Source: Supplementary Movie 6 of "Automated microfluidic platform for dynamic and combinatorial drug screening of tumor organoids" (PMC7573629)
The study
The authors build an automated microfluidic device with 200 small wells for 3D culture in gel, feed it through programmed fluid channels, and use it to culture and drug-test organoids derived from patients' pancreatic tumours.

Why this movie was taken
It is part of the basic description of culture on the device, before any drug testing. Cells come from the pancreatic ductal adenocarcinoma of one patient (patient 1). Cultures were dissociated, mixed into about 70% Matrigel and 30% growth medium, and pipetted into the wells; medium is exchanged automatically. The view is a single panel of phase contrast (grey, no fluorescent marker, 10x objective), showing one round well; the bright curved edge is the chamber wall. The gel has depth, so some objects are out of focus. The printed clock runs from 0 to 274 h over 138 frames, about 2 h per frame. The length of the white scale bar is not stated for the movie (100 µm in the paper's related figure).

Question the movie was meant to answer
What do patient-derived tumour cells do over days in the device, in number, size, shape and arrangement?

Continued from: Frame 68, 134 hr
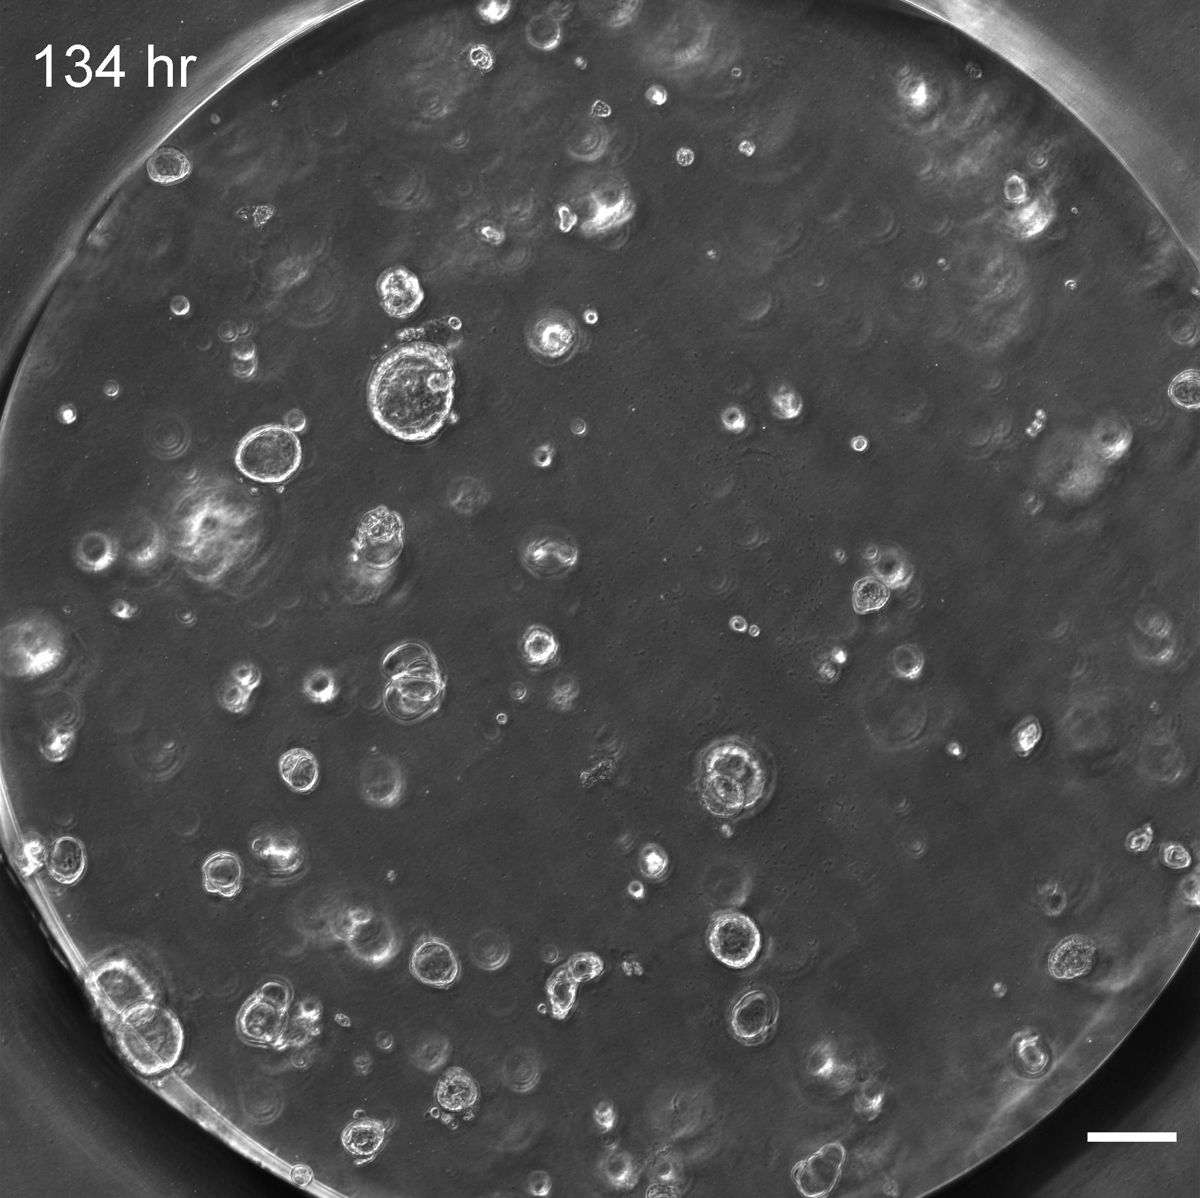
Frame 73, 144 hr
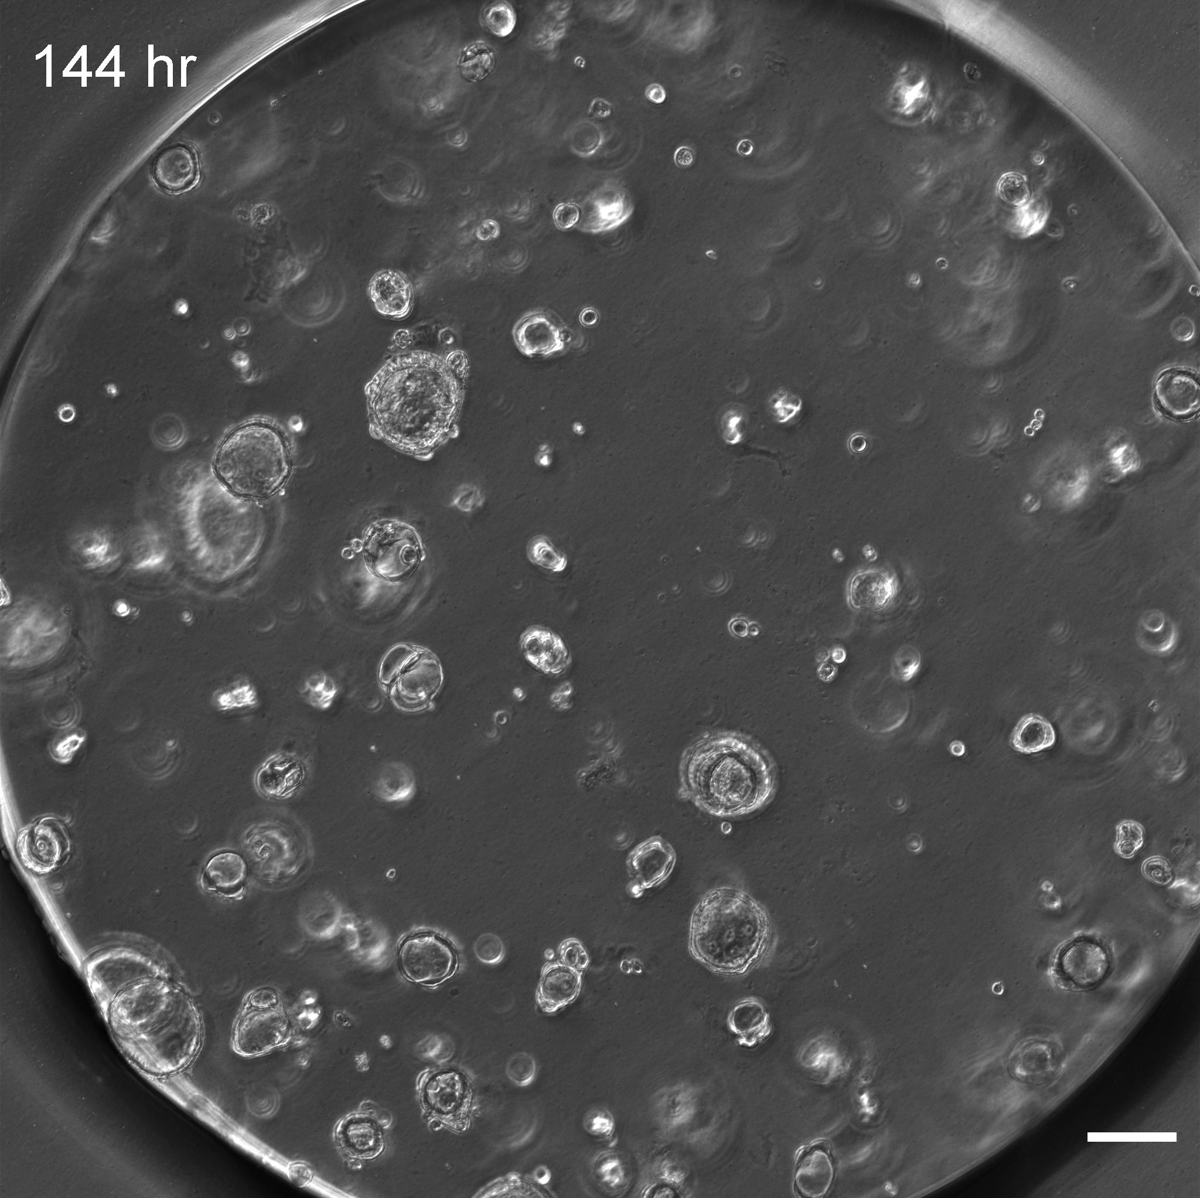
The large cyst now shows the clearest leak-and-refill cycle so far. It swells until 136 h; by 138 h it is about a quarter narrower and dented inward on one side, with a thick granular wall. It regains most of its width by 142 h and exceeds it by 144 h, with small buds around its edge. So sudden a loss fits fluid escaping through a breached wall; resealing, renewed secretion and elastic recoil of the gel could explain the recovery. In mouse pancreatic organoids, opening the junctions with a claudin-binding toxin is enough to collapse the lumen (PMC12807866). A focus shift at about 140 h adds to the granular look and blurs the first step of recovery.

Neighbouring cysts keep their own timing. The unit to its lower left ends clearly wider, and a ring below centre nearly doubles in area. Beneath the lower-left unit, a diffuse, out-of-focus body resolves into a deep cyst. In the pair above the growing ring, the smaller cyst keeps its full outline inside the wider outer wall, as two cysts overlapping in depth would. At the lower left wall, the two cysts enlarge and now overlap with crossing outlines, so the flattened boundary I described may be partly overlap in depth. The bent chain compacts into an oval with a small cluster attached.

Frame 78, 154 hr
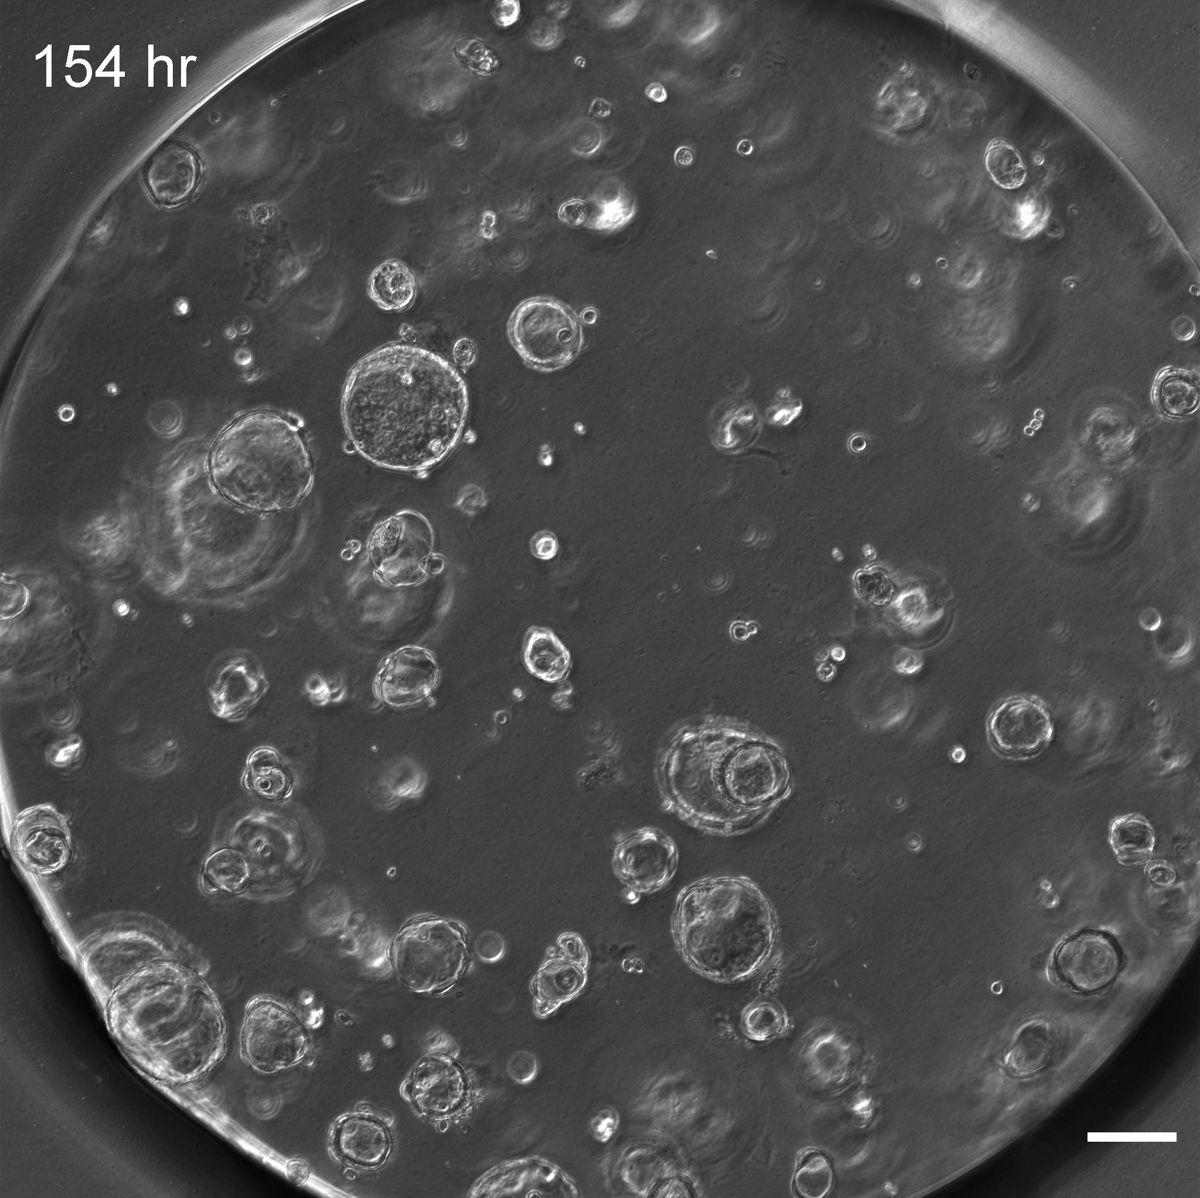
Inflation dominates this interval. The large cyst refills steadily to a smooth sphere about a third wider, more than doubling in volume if spherical. Most of its edge buds flatten into a thin, taut wall, so some were probably slack epithelium folded by the collapse. Human pancreatic ductal organoids elsewhere move ions and fluid into the lumen, raising its pressure and forming cysts (PMC10307727). Swelling faster than cells could divide fits that here.

The cyst to its lower left widens too, as does the deep, blurred cyst beneath it, now among the largest units in the well. A compact unit to the large cyst's upper right opens into a ring, mostly by 148 h, and another by the right side of the well rounds open more gradually. With so many units expanding together, a shared stimulus seems possible, but a rounded unit right of centre shrinks to a lobed granular body by about 150 h, while the blurred unit it had overlapped swells beside it, so timing is not uniform.

In the overlapping pair below centre, the outer wall widens while the inner ring stays intact and shifts to one side, as expected of two separate cysts. The cyst below them grows too, and a granular strand now reaches toward its small neighbour, possibly cells or shed debris.

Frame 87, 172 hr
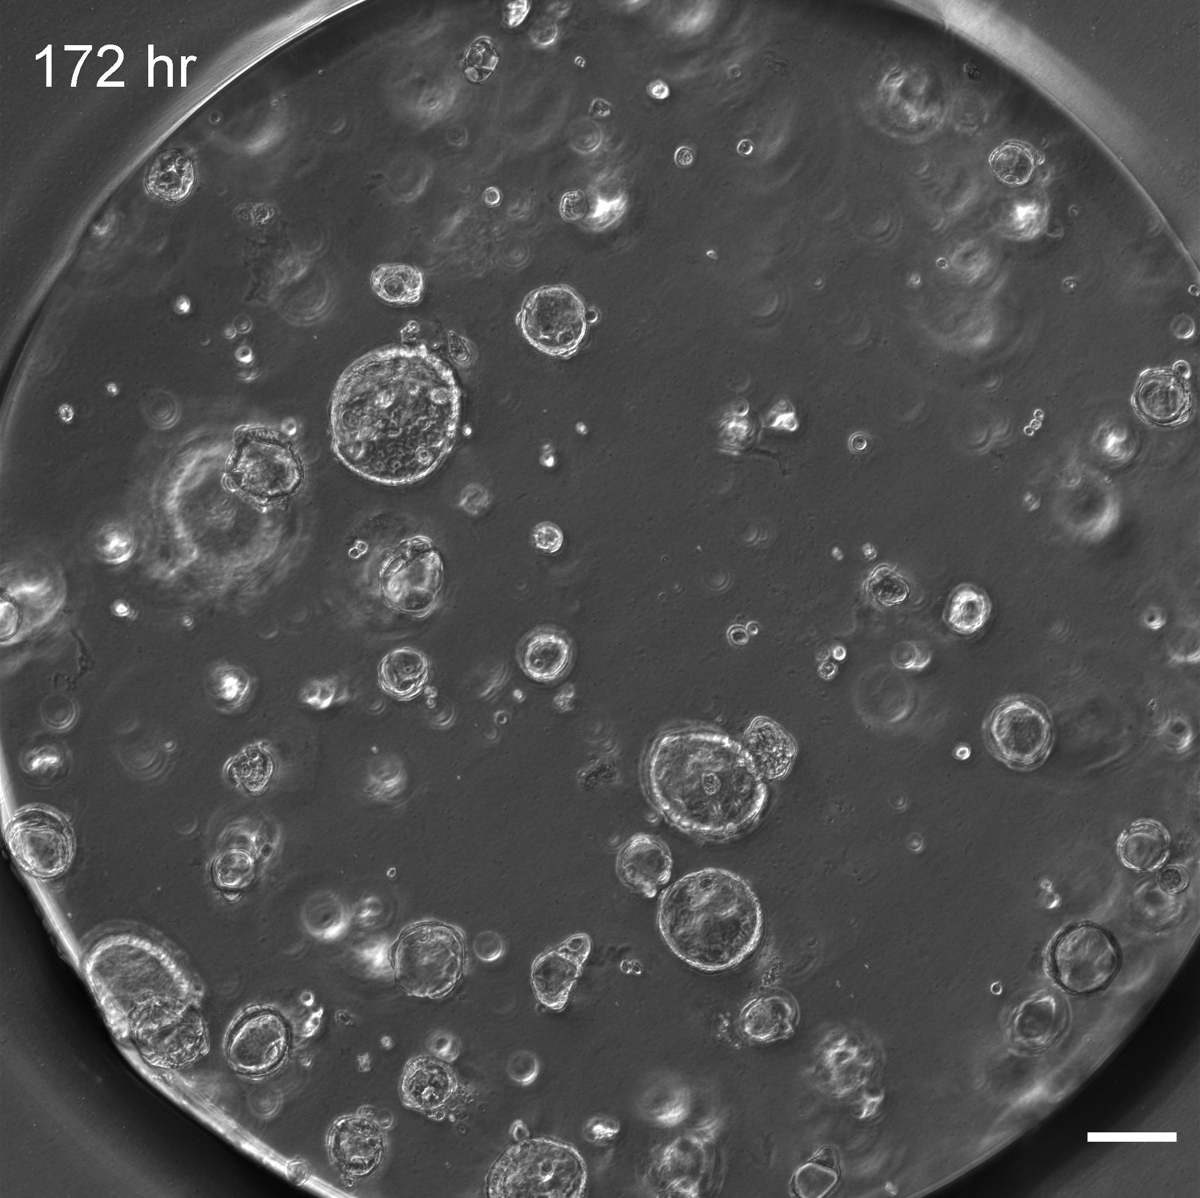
Individual cysts are rupturing while others stay inflated. The cyst to the large sphere's lower left widens until about 160 h, is a compact granular ball by 164 h, and by 172 h is angular with an inner contour, perhaps starting to reopen. The front cyst at the lower left wall also grows until about 160 h, then crumples by 170 h, while the one behind stays round. The cyst above centre shrinks sharply between 156 and 158 h, and refills by about 166 h. Slow filling and abrupt loss fit secretion raising pressure until the epithelium leaks, its slack cells then folding together. A shared disturbance such as medium exchange could contribute to losses this close in time, but they are several hours apart and the large sphere narrows only by about a tenth, so local wall strength probably matters too.

The overlapping pair below centre now separates: the inner ring slides beyond the outer wall on the side opposite its entry and shrinks to a granular body there, leaving an intact round cyst. The smaller cyst has therefore passed across the larger one at another depth without fusing, carried by migration, by rotation of the pair or by the gel yielding as they swell.

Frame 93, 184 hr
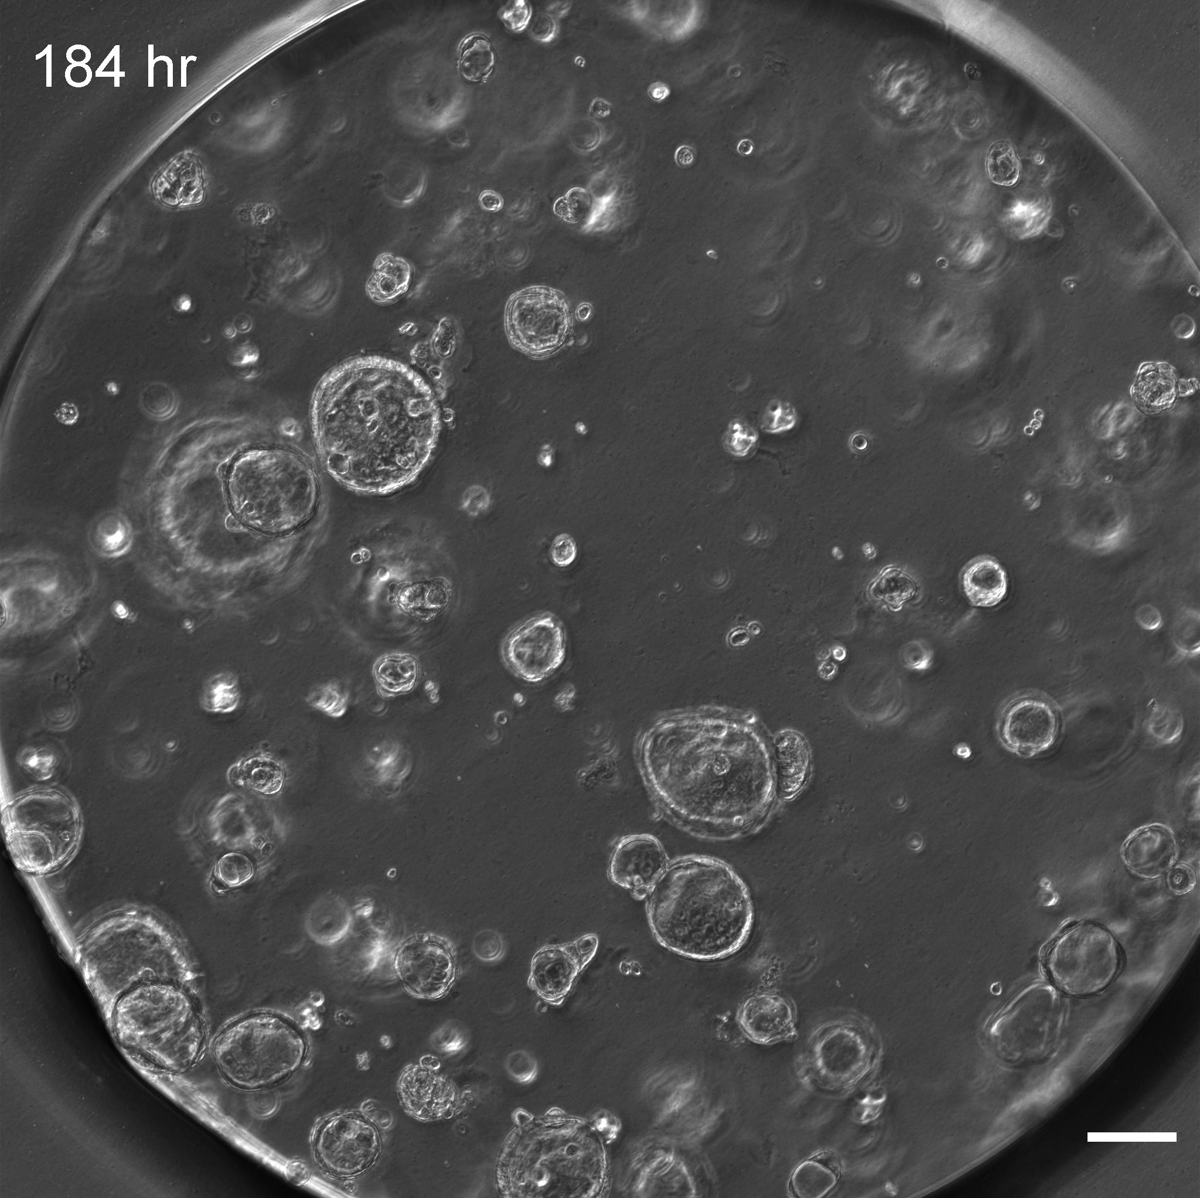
Collapsed cysts are refilling, which shows that a leak does not destroy the epithelium's ability to seal and secrete. The cyst to the large sphere's lower left settles the doubt I had at 172 h: its angular wall smooths and widens steadily into a round ring by 184 h. The front cyst at the lower left wall also regains a smooth outline. Below centre, the round cyst beneath the formerly overlapping pair runs a whole cycle, shrinking to a granular body between 174 and 176 h and returning to nearly its starting width by 184 h. Refilling takes several times longer than loss, as expected if the wall leaks suddenly, then reseals its junctions while ion transport draws water back in.

That loss is not alone. A cyst below the large sphere crumples in the same two hours and stays compact, so recovery is not guaranteed, and the cyst above centre shrinks just before, between 172 and 174 h. Three losses within four hours make a shared disturbance possible, although other cysts keep filling through it. The large sphere holds its size while shifting toward its refilling neighbour, but I see no fusion. A lower-right granular unit opens into a ring, though focus may contribute.

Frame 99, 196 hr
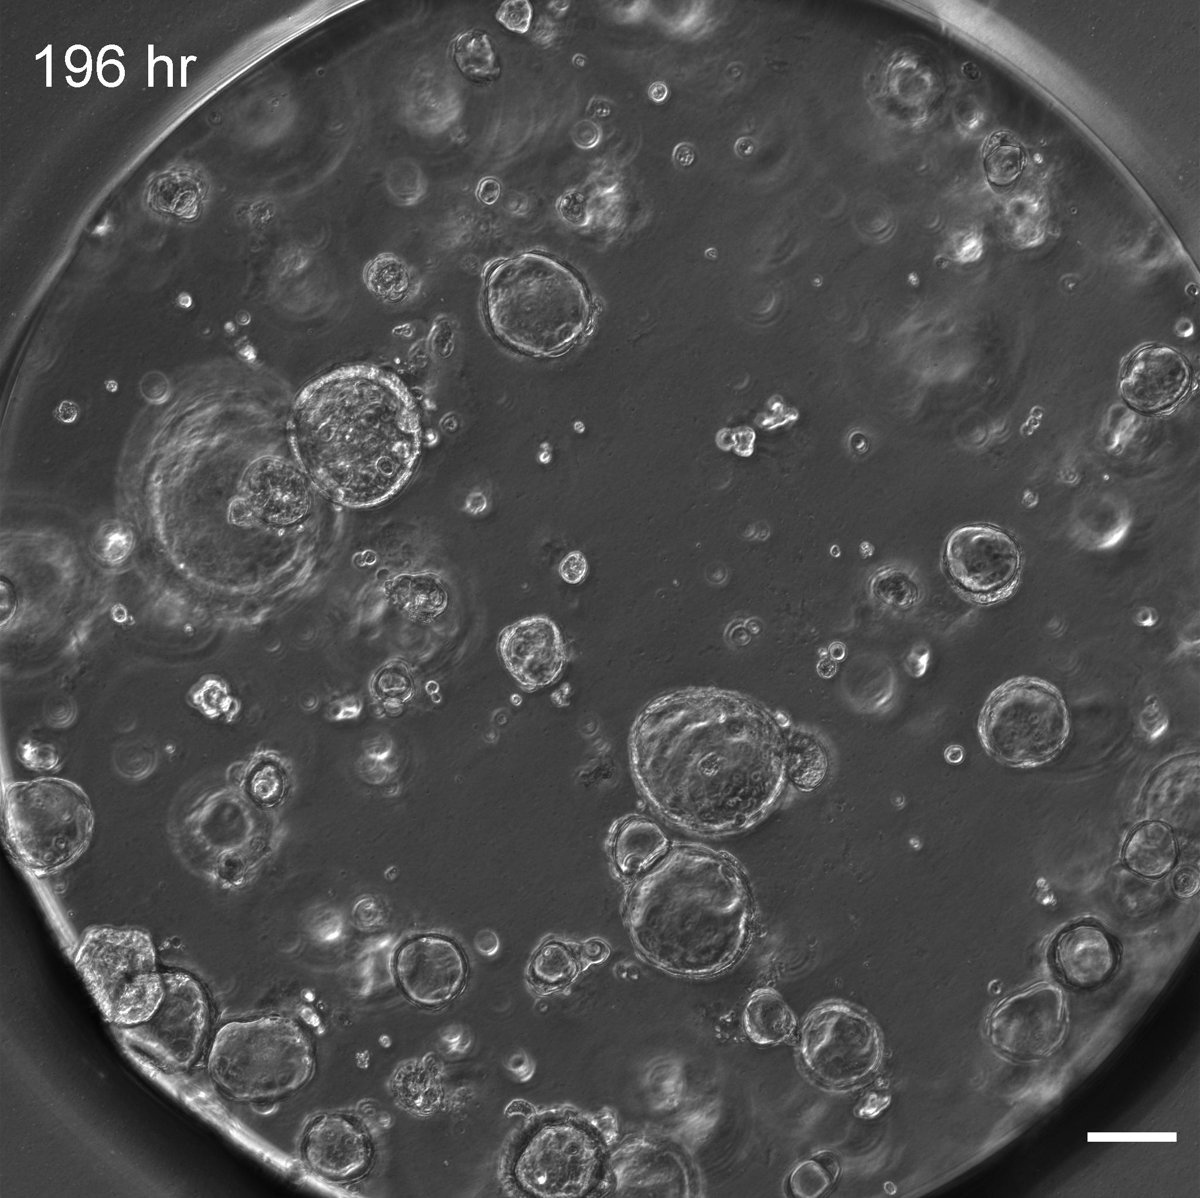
Resealed cysts are failing again, so recovery is only temporary for some epithelia. The cyst to the large sphere's lower left, round at 184 h, collapses between 188 and 192 h into a lobed granular body, its second loss in about a day. Its wall probably reseals well enough to hold pressure but leaks when stretched again. The deep cyst beneath it widens through the same hours, so this loss is local. The rear cyst at the lower left wall crumples between 186 and 188 h while the front one stays open, the reverse of their earlier pattern, which also favours local failure over a common trigger.

Other units fill. The cyst above centre, deflated since about 174 h, reopens with a thin wall, mostly after 190 h, about 1.6 times wider and so roughly fourfold in volume if spherical. That is too fast for division alone and fits fluid secretion stretching existing cells. Two units right of centre widen too. A small left-hand unit opens into a ring by 192 h and compacts again by 194 h, so even small units appear to cycle.

